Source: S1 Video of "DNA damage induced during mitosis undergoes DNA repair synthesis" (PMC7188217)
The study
The authors use a focused 780 nm femtosecond laser to damage a submicron spot on selected chromosomes of living mitotic cells, then study the DNA damage response and the later fate of the cells.

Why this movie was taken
It belongs to the fate-tracking experiments, in which cells hit in metaphase, anaphase or G1 were followed for at least 40 h. Here one cell is targeted in metaphase. The cells are most likely human U2OS osteosarcoma cells (the paper's default line; not stated for this file). Single panel, greyscale phase contrast, no fluorescent marker. The first frame, labelled Pre-Laser, was taken with a 63x objective, so the cell looks larger; later images use a 20x objective for a wider field. The date and clock time are printed in the file name at the top: 9 March 2012, 16:36:28 in the first frame, and 11 March, 09:19:20 in the last, about 40.7 h later. No scale bar is visible in the two frames supplied. A white ellipse is drawn in the last frame; its meaning is not stated.

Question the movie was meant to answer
What happens to a cell, and to any progeny it may have, after laser damage to a chromosome in metaphase, over roughly 40 h?

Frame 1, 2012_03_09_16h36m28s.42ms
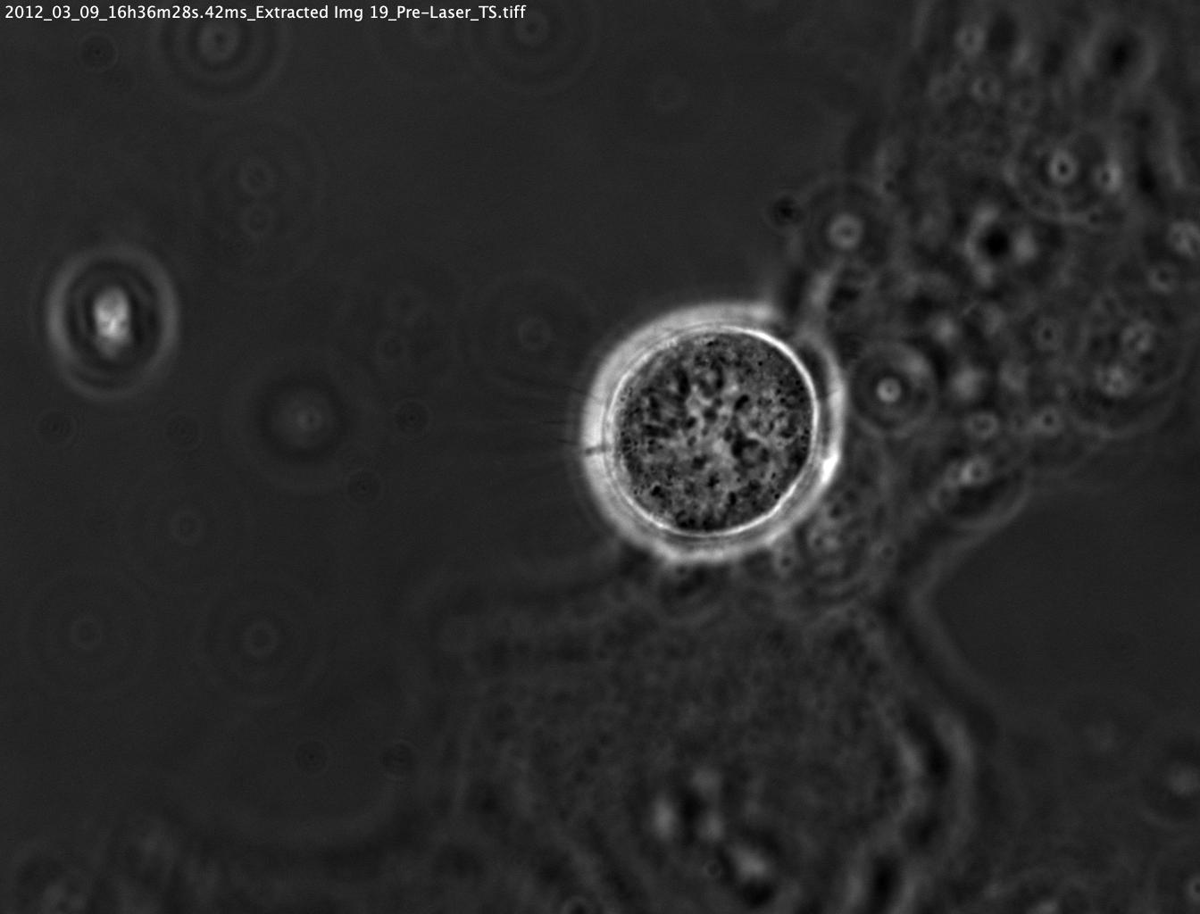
The targeted cell, probably a human U2OS cell, is in mitosis and has not yet been hit. It has rounded into a near-perfect sphere, while its interphase neighbours stay spread and lie out of focus below its midplane. In mitotic cells generally, Cdk1 activity drives focal adhesions to disassemble, and a contractile actomyosin cortex with osmotic swelling rounds the cell. Fine streaks on its free side are probably retraction fibres, which keep it anchored and guide respreading.

No nuclear outline or nucleoli are visible, consistent with nuclear envelope breakdown. Dark, phase-dense clumps lie scattered through the interior, some probably condensed chromosomes and others organelles. I see no clear edge-on plate, so the plate may be tilted or face-on, or alignment incomplete; the metaphase call comes from the study.

Normally, the spindle checkpoint holds the cell here until kinetochores are attached; APC/C then triggers sister separation and exit. The laser will break DNA in one chromosome when, from other work, mitotic cells mark breaks with γH2AX and MDC1 but largely suppress downstream 53BP1 recruitment and homologous recombination. The experiment asks whether the cell still divides, and whether any daughters inheriting damage cycle, arrest, or die over about 40 h.

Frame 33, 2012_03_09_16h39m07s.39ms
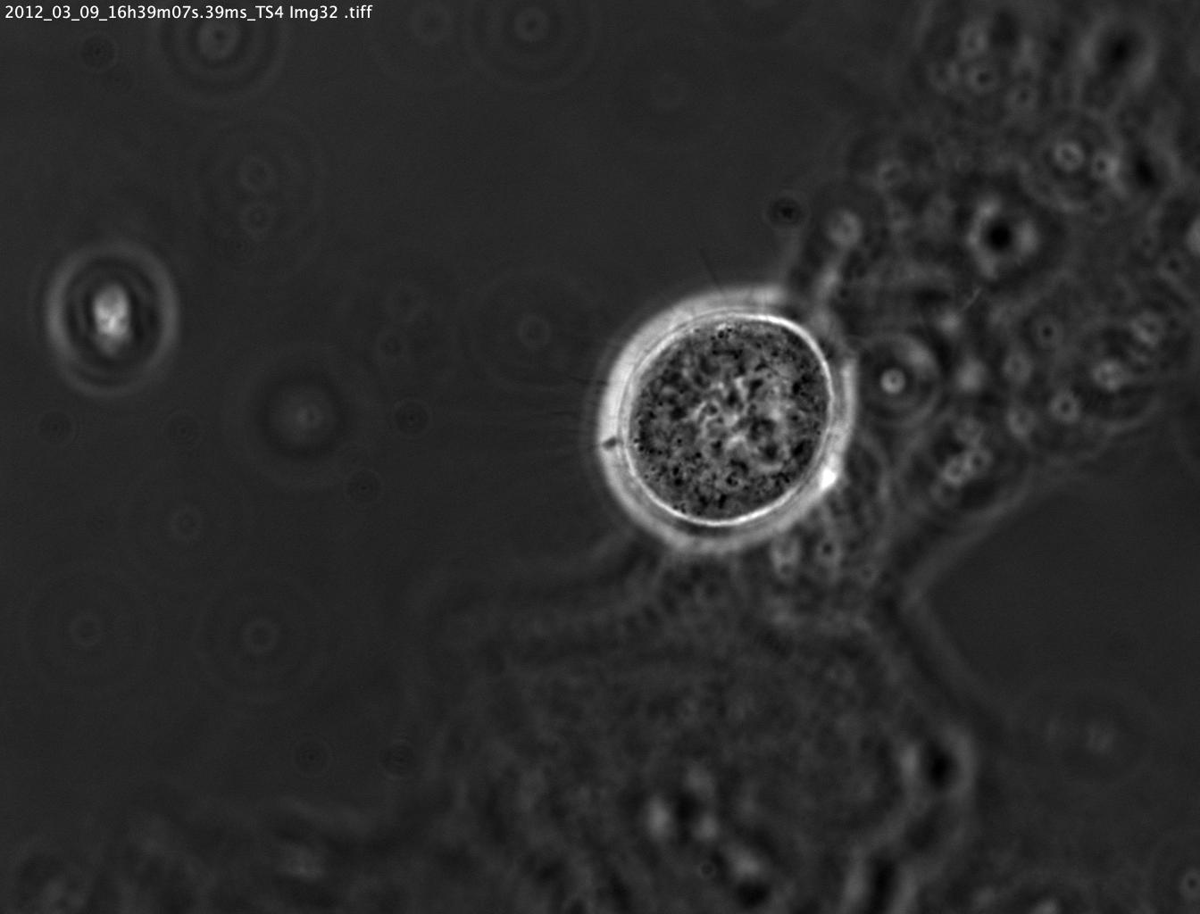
The cell is still held in mitosis. Over these 2 min 39 s it stays rounded, with no chromosome separation, cleavage furrow or blebbing. An unmet spindle checkpoint could explain this, but so could a normal metaphase, which often lasts many minutes.

Early in the interval, short dark rods fan outward around a paler centre. This tentatively favours the face-on plate I raised before: a chromosome rosette seen down the spindle axis. The pattern then breaks into scattered short clumps, probably through chromosome oscillation, organelle jostling or a small focus change. Phase contrast cannot separate these.

The sphere becomes slightly less circular and shifts a little toward its neighbours, while its retraction fibres persist. Uneven cortical tension or pulling by adhesions could do this.

I see no distinct lesion, and the labels do not say when the laser fired. Even if it has fired, a submicron DNA break need not be visible without a marker, and the cell shows no acute collapse.

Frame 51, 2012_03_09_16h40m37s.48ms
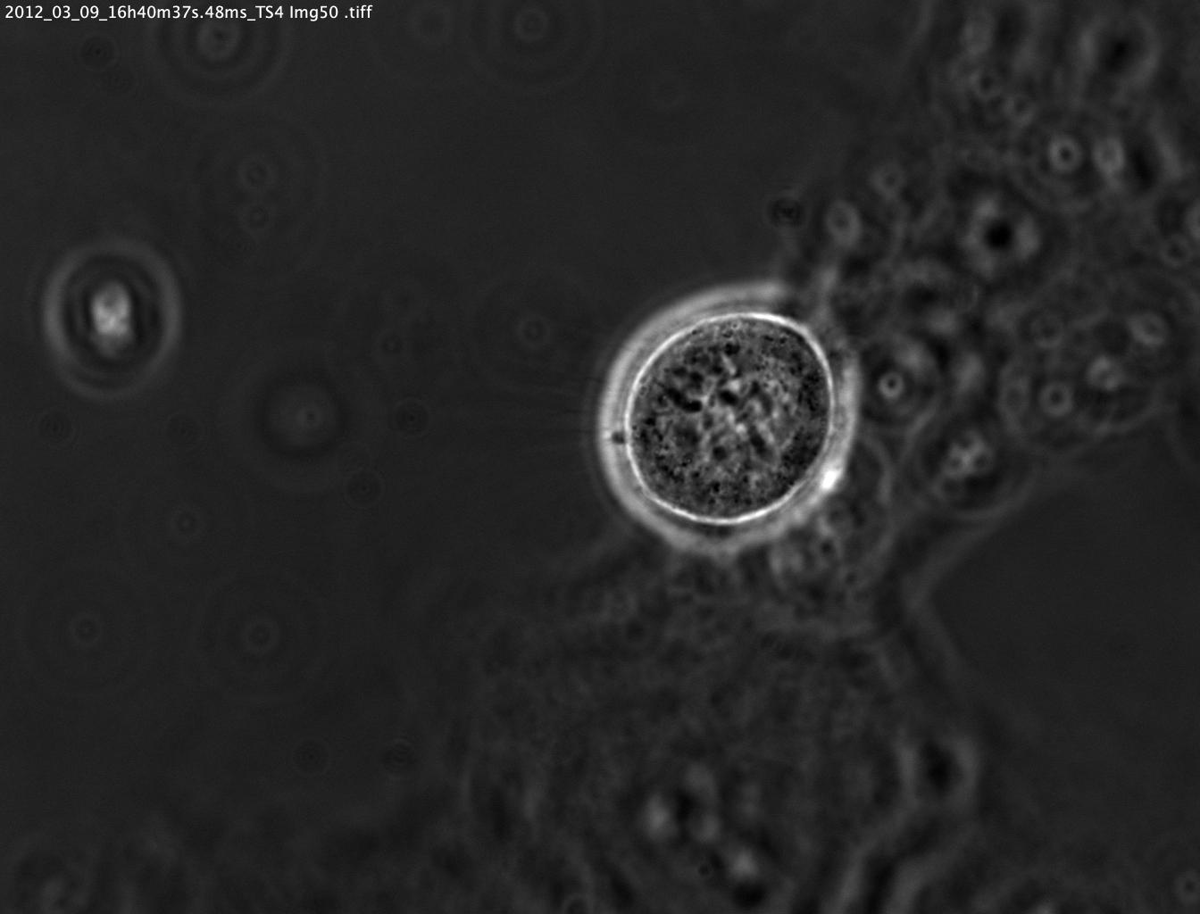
The cell is still in mitosis, and its chromosomes are probably being held in an organised array by the spindle. Within about 15 to 45 s, thick dark rods again radiate from a paler centre, while fine granules crowd the periphery. This strengthens the face-on rosette reading: kinetochores would be gathered centrally with chromosome arms splayed outward, and the spindle region would largely exclude organelles, as it does in other mitotic cells.

By the end the rods are less evenly radial, with several still distinct. Because the pattern returned, its earlier break-up was probably a passing change in focus or tilt, perhaps with chromosome oscillation, rather than lasting disorder. Retraction fibres also look fainter, which focus drift could explain without detachment.

The cell outline barely changes, so cortical tension appears steady over these 90 s. I see no anaphase, furrow, blebbing or identifiable lesion, so the laser's timing and any checkpoint delay remain unresolved.

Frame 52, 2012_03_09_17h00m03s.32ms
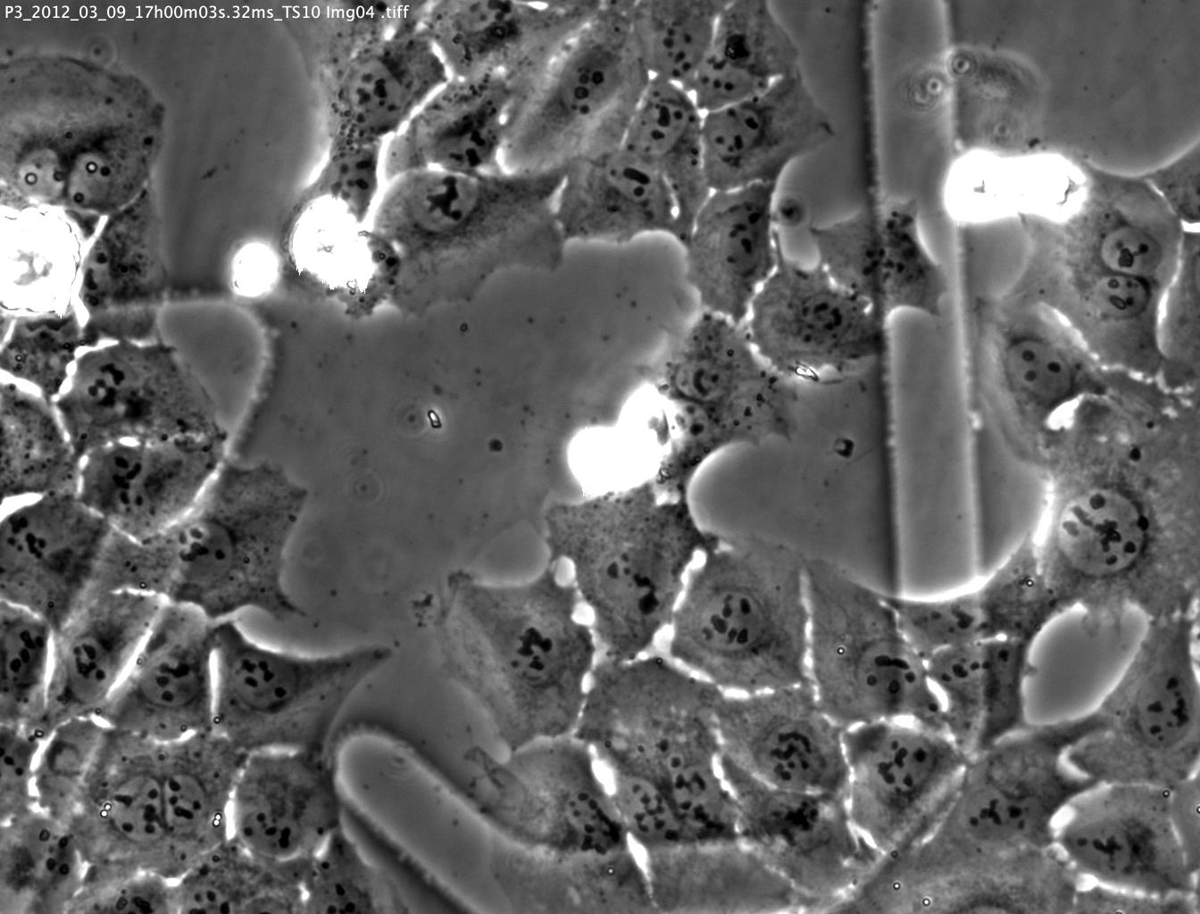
The targeted cell has probably left metaphase and divided, or is finishing cytokinesis. Where one sphere sat at the edge of the cell-free gap, there is now a bright, two-lobed rounded body with a cleft between the lobes. The objective has changed to 20x, but the gap, the neighbours and a particle in the gap sit at matching scaled distances, which supports its identity.

If so, the spindle checkpoint was satisfied within the 19 min 26 s between these frames, letting APC/C trigger sister separation and an actomyosin ring constrict the cell. This argues against prolonged checkpoint arrest, though not against a short delay. Both lobes remain rounded, so respreading has barely begun.

Phase halo saturates the pair, hiding chromosomes, any bridge and the midbody; an overlapping rounded neighbour could mimic two lobes. Respreading into two nucleated cells would settle it. Most surrounding cells are spread interphase cells with clear nucleoli, so the culture looks healthy.

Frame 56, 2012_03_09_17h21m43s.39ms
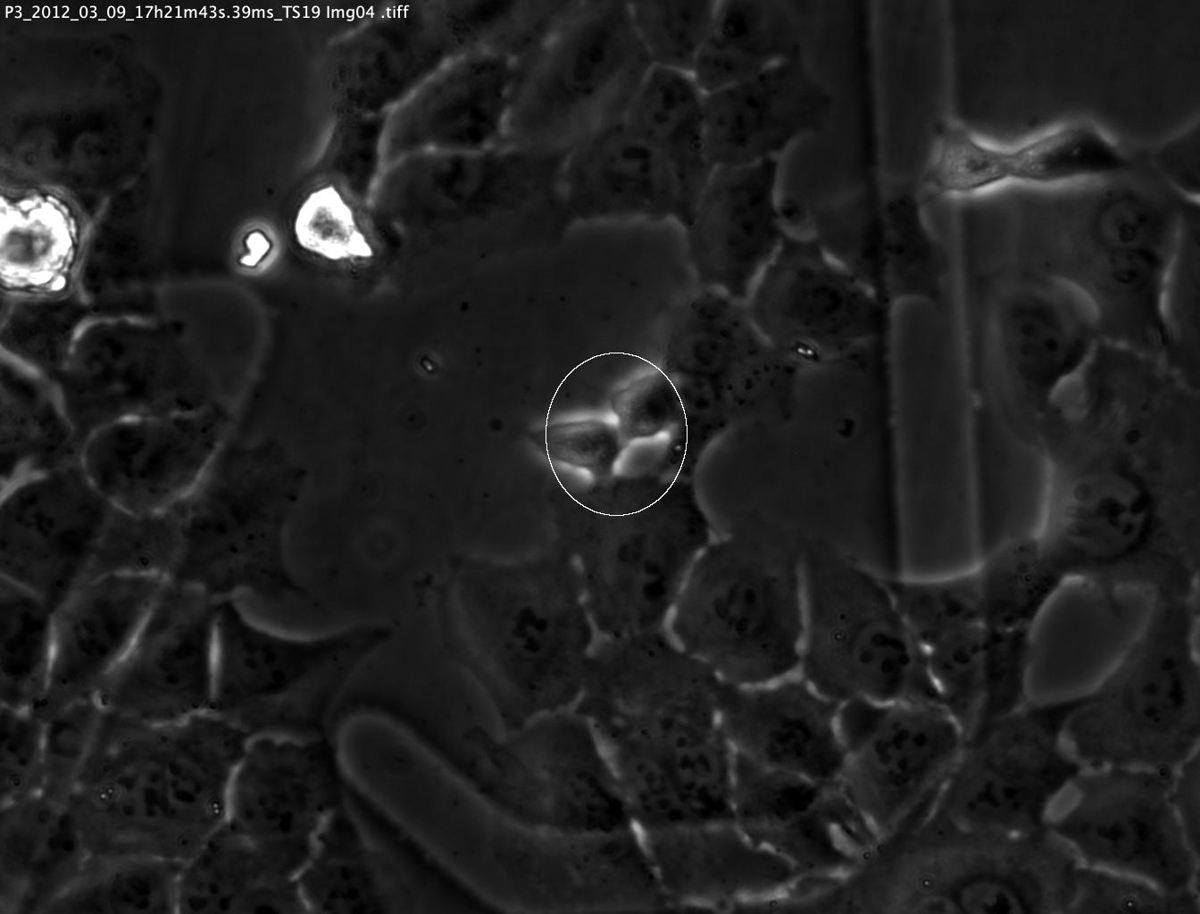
The targeted cell has divided, and its two daughters are respreading as they enter G1. Two separate, darker bodies have replaced the bright pair, with a clear boundary between them; one now tapers into the cell-free gap. This supports the earlier division call, and the ellipse appears to mark this progeny. Although the image is dimmer overall, other rounded cells still shine brightly, so the daughters' loss of halo reflects real flattening. Little changed in the first minute; thinning was evident by 17:14 and strong by 17:18.

In exiting cells generally, falling Cdk1 activity relaxes the rounded cortex and lets integrin adhesions and Rac-driven protrusions rebuild. An apparently untargeted pair nearby flattens on a similar schedule, still joined by a narrow waist, so any damage has not obviously blocked exit or respreading.

A bright patch beside the daughters may be a thick lobe or halo. I cannot resolve reformed nuclei, a chromatin bridge or the midbody, so completed abscission and damage inheritance remain unknown.

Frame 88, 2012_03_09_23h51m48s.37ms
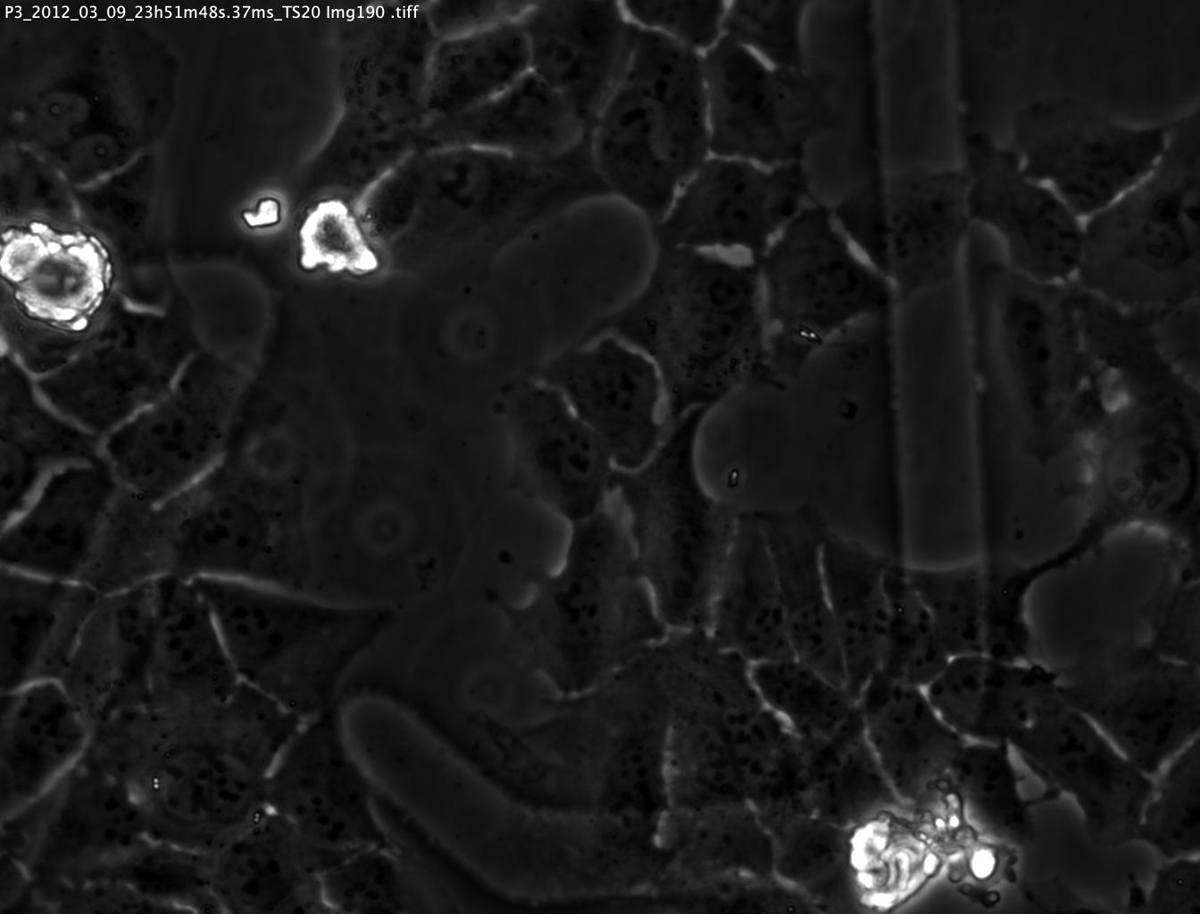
The targeted cell's daughters have both survived into interphase, about seven hours after the laser experiment began. By 18:18 they lay flat against each other with a thin boundary between them, and the bright patch beside them had shrunk, so it was probably a thick lobe still spreading. They can be followed from image to image after the ellipse goes, and both now show dark nucleoli. Nuclei have therefore re-formed; in other cells, nucleoli rebuild as falling Cdk1 lets rRNA synthesis resume. Neither daughter re-rounds or blebs, but normal G1 and damage-induced arrest would look alike this early.

Several untargeted neighbours below rounded by 18:18, passed through blebbing lobes, and appeared as respreading pairs by 19:32; the patch was flat by 20:34. These are clustered divisions in which blebbing accompanied cytokinesis. Further down, a cell that was a smooth sphere until 23:02 bulged at 23:14 and was a heavily blebbed mass by 23:27, gathered into two main parts by 23:51. The same course in its neighbours makes vigorous mitotic exit likely; apoptosis would look similar until the cells respread or break up. It lies well away from the daughters.

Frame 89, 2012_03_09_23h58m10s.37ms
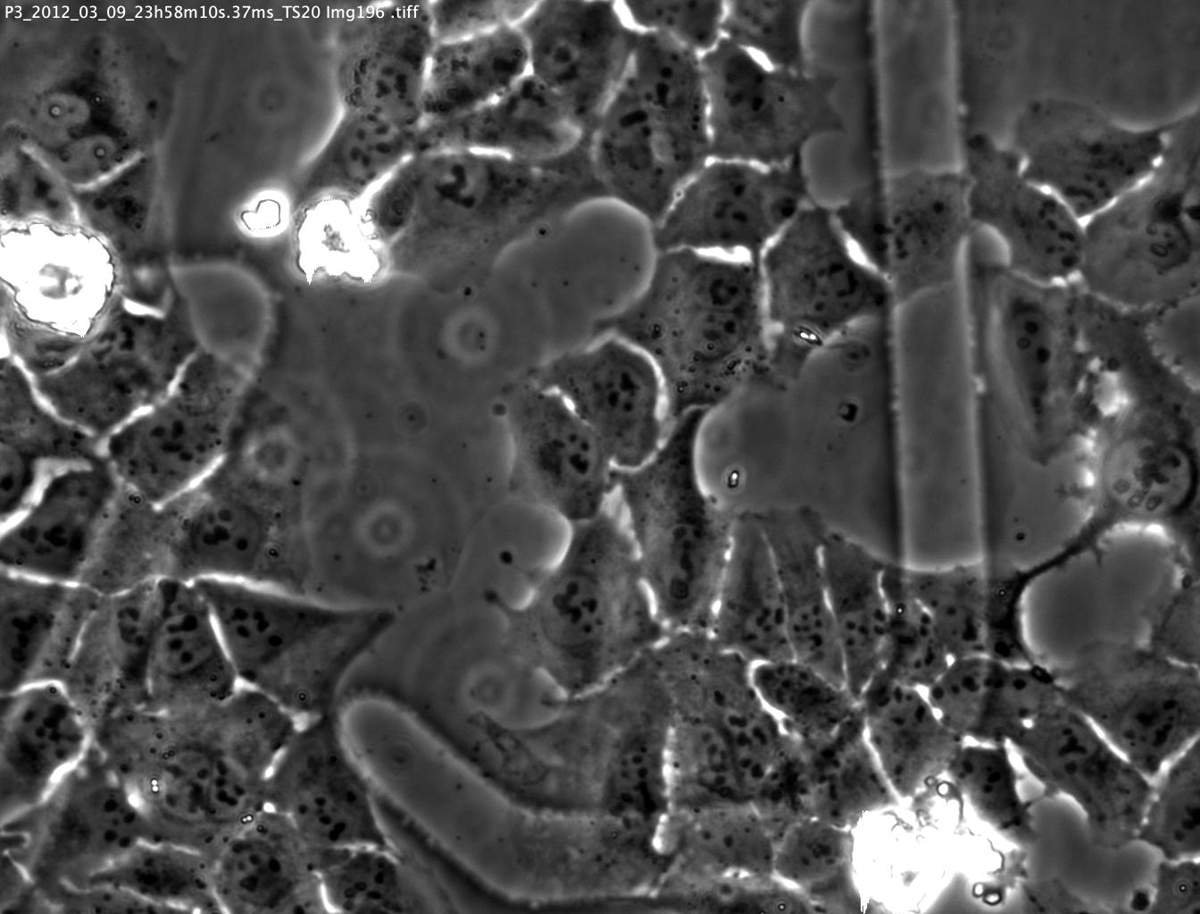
The system barely changes over these 6 min 22 s. The targeted cell's two daughters stay flat, side by side at the gap edge, in interphase. The whole field brightens together, cell-free areas included, so this is an illumination or exposure change rather than cells thickening or rounding.

The brighter image does strengthen one earlier point: each daughter shows a cluster of dark nucleoli, much like its untargeted neighbours, so both probably have re-formed, transcribing nuclei. I can make out no micronucleus or bridge, but small ones could be missed at 20x. Seven hours or so after division, this still fits either ordinary G1 or a damage-induced G1 arrest, for example through p53 and p21, which this movie cannot report.

The blebbed cell far from the daughters remains a bright mass with vesicles around it, and saturation now hides whether its blebs are retracting, as they would after cytokinesis, or its fragmentation is advancing. The monolayer around it is intact.

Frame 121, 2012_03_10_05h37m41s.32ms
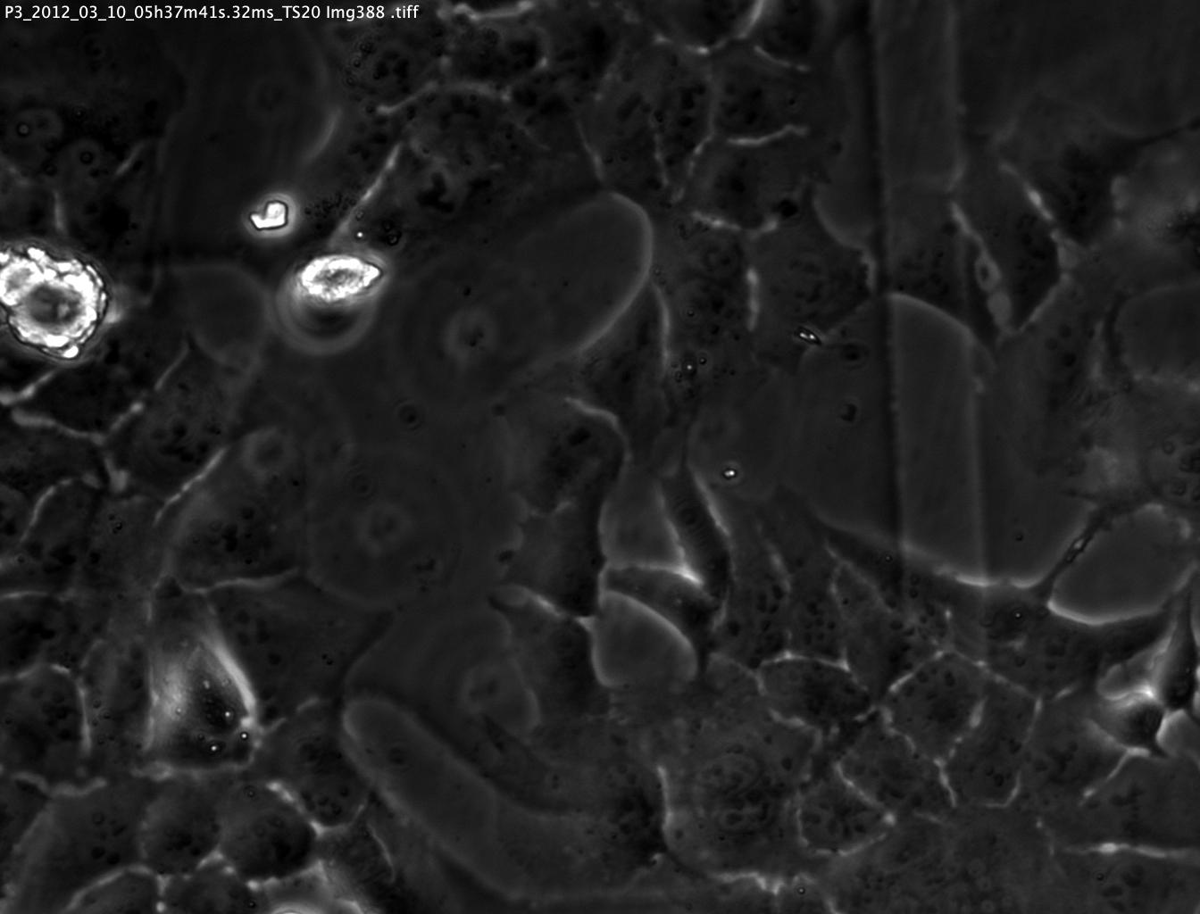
Two untargeted neighbours of the targeted cell's daughters pass through mitosis. One lay between the daughters and the second gap, the other just below it, and both were already separate cells there when the targeted cell divided. They pull back by 02:57, opening holes in the sheet, and are spheres by 03:09 to 03:21, one trailing retraction fibres. The lower one is a chain of blebbing lobes by 03:58 and the upper one by 04:23. By 05:37 narrow, flat cells occupy the site. Cytokinesis fits, with cortical tension driving transient blebs; their paired timing suggests these neighbours are sisters. The targeted cell's two daughters stay flat beside them throughout, each with nucleoli.

The heavily blebbed cell seen lower in the culture before midnight has become a round body beside a spreading cell by 00:28, and flat cells by 01:18, so it was dividing.

An untargeted cell across the gap stays round for about three hours, from 01:18 to 04:10, suggesting a checkpoint-delayed mitosis. It is notched at 04:35, then flattens into what looks like a single body, so its cytokinesis may have failed.

A thick granular body at the gap's far edge, rounded since the first wide view, puts out smooth spherical blebs by 01:18 that give way to one large swelling by 04:10. It never respreads and is probably dying.

